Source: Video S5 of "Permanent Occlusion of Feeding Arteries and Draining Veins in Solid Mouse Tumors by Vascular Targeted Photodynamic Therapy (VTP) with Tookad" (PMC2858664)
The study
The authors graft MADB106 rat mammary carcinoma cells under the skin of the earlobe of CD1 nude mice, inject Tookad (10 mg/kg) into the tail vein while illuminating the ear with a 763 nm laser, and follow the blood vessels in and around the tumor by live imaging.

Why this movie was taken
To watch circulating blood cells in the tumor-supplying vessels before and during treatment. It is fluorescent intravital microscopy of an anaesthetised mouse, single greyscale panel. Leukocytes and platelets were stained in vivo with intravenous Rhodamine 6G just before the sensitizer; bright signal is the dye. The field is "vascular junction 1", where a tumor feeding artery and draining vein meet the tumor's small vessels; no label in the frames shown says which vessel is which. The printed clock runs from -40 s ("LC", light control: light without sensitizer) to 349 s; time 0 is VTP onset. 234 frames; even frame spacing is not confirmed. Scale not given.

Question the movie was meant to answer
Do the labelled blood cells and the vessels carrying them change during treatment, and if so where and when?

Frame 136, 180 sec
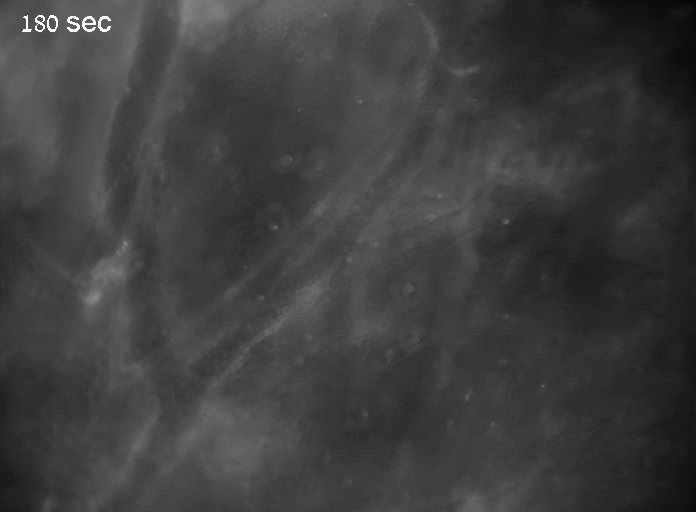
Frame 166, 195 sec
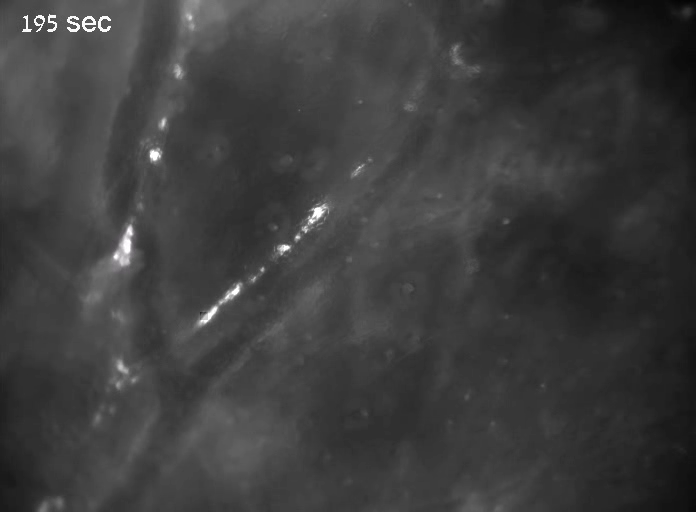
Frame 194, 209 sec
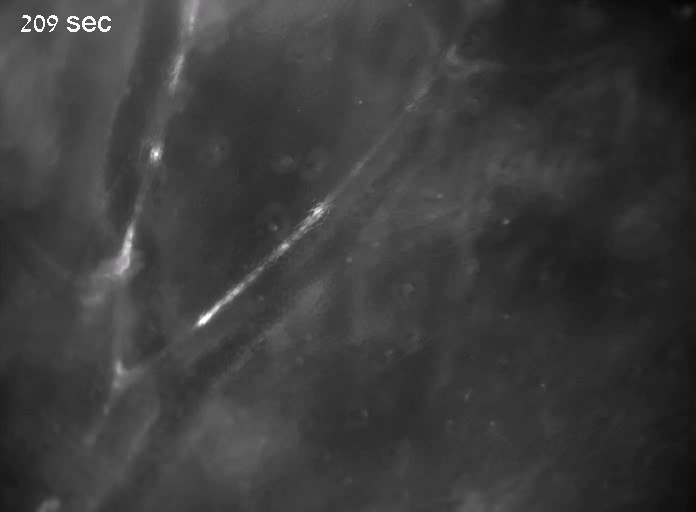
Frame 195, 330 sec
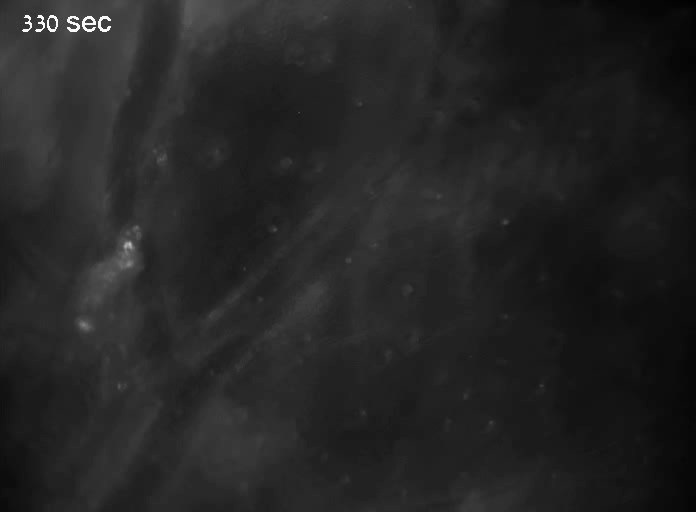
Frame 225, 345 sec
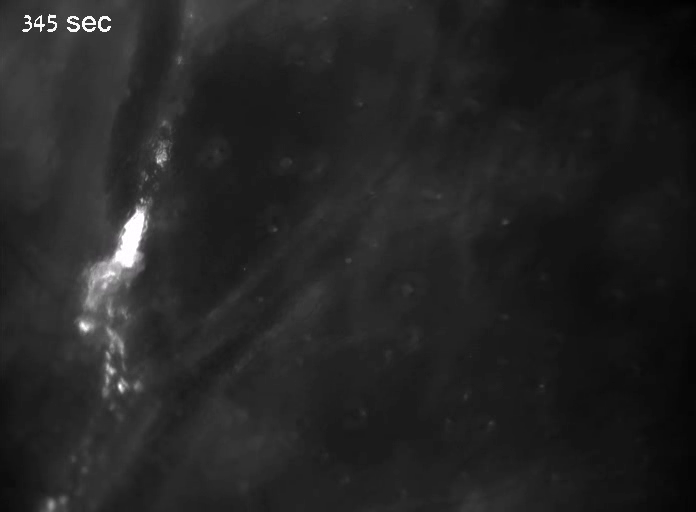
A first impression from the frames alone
Bright deposits fade across each unrecorded gap and come back in place within about one to five seconds of recording resuming. Seen: at 180 s and at 330 s the presumed artery carries almost no sharp signal, apart from haze or a few grains at the side branch. Deposits then brighten in place from 181 to 185 s and from about 331 to 337 s, with no labelled material seen arriving. Known: rhodamine dyes packed in mitochondria can be self-quenched and brighten when released, and Tookad also absorbs green light. Inference: two chance clotting episodes that each begin just as recording resumes are less likely than a link to the imaging light. The light could drive real injury and platelet capture on wall already loaded with drug, or it could release quenched Rhodamine 6G from cells already there. Either would change how clot timing is read from this kind of movie. A dye artefact confined to arterial wall would itself report selective mitochondrial injury there.

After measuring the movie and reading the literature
Clots brighten each time filming restarts
In one mouse's tumour-feeding artery under light-activated drug treatment, clot-like deposits were mostly dim or gone when filming restarted after each of two long pauses and brightened within about ten seconds, but fewer than half came back where they had been, and whether the imaging light causes this is untested.

What would settle the cause cannot be run here: the shutter log, varied recording starts, Rhodamine 6G with light but no Tookad, and a separate platelet label. What follows is one animal and two restarts.

Seen: deposits in the feeding artery dim across both long gaps. Of sites bright at the end of a block, 11 of 11 and 16 of 22 drop below half. In the second gap general dimming contributes, since 11 of 37 tissue spots also drop below half. After restart, 19 of 23 and 19 of 19 sites begin to rise within 10 s, but only 10 and 12 within 5 s, and no tissue spot of 37 rises with them. Drift, focus and display scaling do not explain it.

The description needs narrowing. Only 12 of 27 lost sites regain half their signal, the right arm never refills, and the 330 s frame already holds a branch deposit. Fading also occurs while recording. Two clumps jump along the vessel with roughly conserved signal, one within a single 0.5 s frame, and the branch deposit spreads. These are bodies in the lumen, as the authors say. That cell type is platelets is their reading; it is not tested here. Some fixed sites brighten with little change of footprint, so dye release inside attached cells remains open.

Untested: that imaging light restarts growth. For it, total growth extrapolates to 3.4 s after the first restart and to the second restart itself. Tissue fading nearly stopped in the gap before 0 s, as if excitation was off. Against it, tissue dimmed through the long gaps as fast as or faster than during recording, so darkness there is not shown. When recording restarted at 0 s there was no burst: 10 of 14 sites began at 13-53 s, and the other four are not the artery deposits. Light and dye without prior injury were therefore not enough. Intermittent flow, plotted in Fig 3, could shed and renew clots with no help from imaging.

The paper reports clotting, mobilisation and a newly formed clot at 5 min, but Fig 6 skips from 60 to 200 s. Figs 1, 4 and 5 show other measurements. The nearest opened work is rose bengal photothrombosis (PMC8929553), where exciting a blood-borne dye makes platelets attach. What is left as new is a possible restart-locked regrowth, which I put near 40%, about equal to ordinary treatment-driven clot cycles.

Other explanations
1) Clot cycles from the treatment itself, unrelated to imaging light, perhaps with excerpts chosen (about 40%). For: Fig 3 plots arterial flow spikes and pauses at 1-5 min, the text reports mobilisation. Against: growth close to 2 of 2 restarts; 180 and 330 s are round, regular times. 
2) Light-released, self-quenched Rhodamine 6G in arterial wall (about 8%) or in cells already attached (about 10%). For: LFA155 brightened 40 to 151 with half-max area 33-35 px; illumination-induced dye release is mentioned for a related dye (PMC3587568). Against: 2 jumps, spreading edge, right arm not returning, no burst at 0 s. Not excluded for fixed sites. 
3) Drift, focus, display or clip exposure change alone (under 5%). Exposure could dim whole clips (tissue 0.73 and 0.70) and inflates gap 2 loss, but 0 of 37 tissue spots rose with the deposits. 
4) Bleaching explains loss in the gap only if excitation stayed on, which would remove the restart trigger; washout or shedding explains loss either way.

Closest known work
Nearest opened: PMC8929553: exciting blood-borne rose bengal makes platelets attach and occlude vessels, mostly in under 80 s; FITC-only vessels do not clot. Same principle; what is left as new is only a possible restart-locked regrowth of Rhodamine 6G deposits during Tookad treatment, seen at 2 restarts in one animal. PMC2858664 (source, opened): same movie, clots and mobilisation, no imaging-light question. PMC9146742 (opened): TMRM light stress makes ROS in mitochondria, no clots. PMC3587568 (opened): dye moving between quenched and unquenched compartments in neurons. PMC3074458 (opened): no passage matched. Abstract only: PMC2033562 (repeat ALA irradiation), PMC11503488 (rhodamine phototoxicity). Search covered open titles and abstracts only.

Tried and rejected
Drift, focus, autoscaling. Return in place: 12 of 27, rejected as a general description. Pure wall-dye release: disfavoured by 2 jumps. Background decay as excitation log: suggests dark for the -33 to 0 s gap, fails to show dark in the long gaps. First block 1 site count was contaminated by the VTP label (6 of 20 detections) and was recounted without it. The detector also finds 2 rising texture sites in the 7 s light control, so a few detections per block may be false. Transient detector cannot exclude capture of single platelets. Two script failures (a check in part) were rerun.

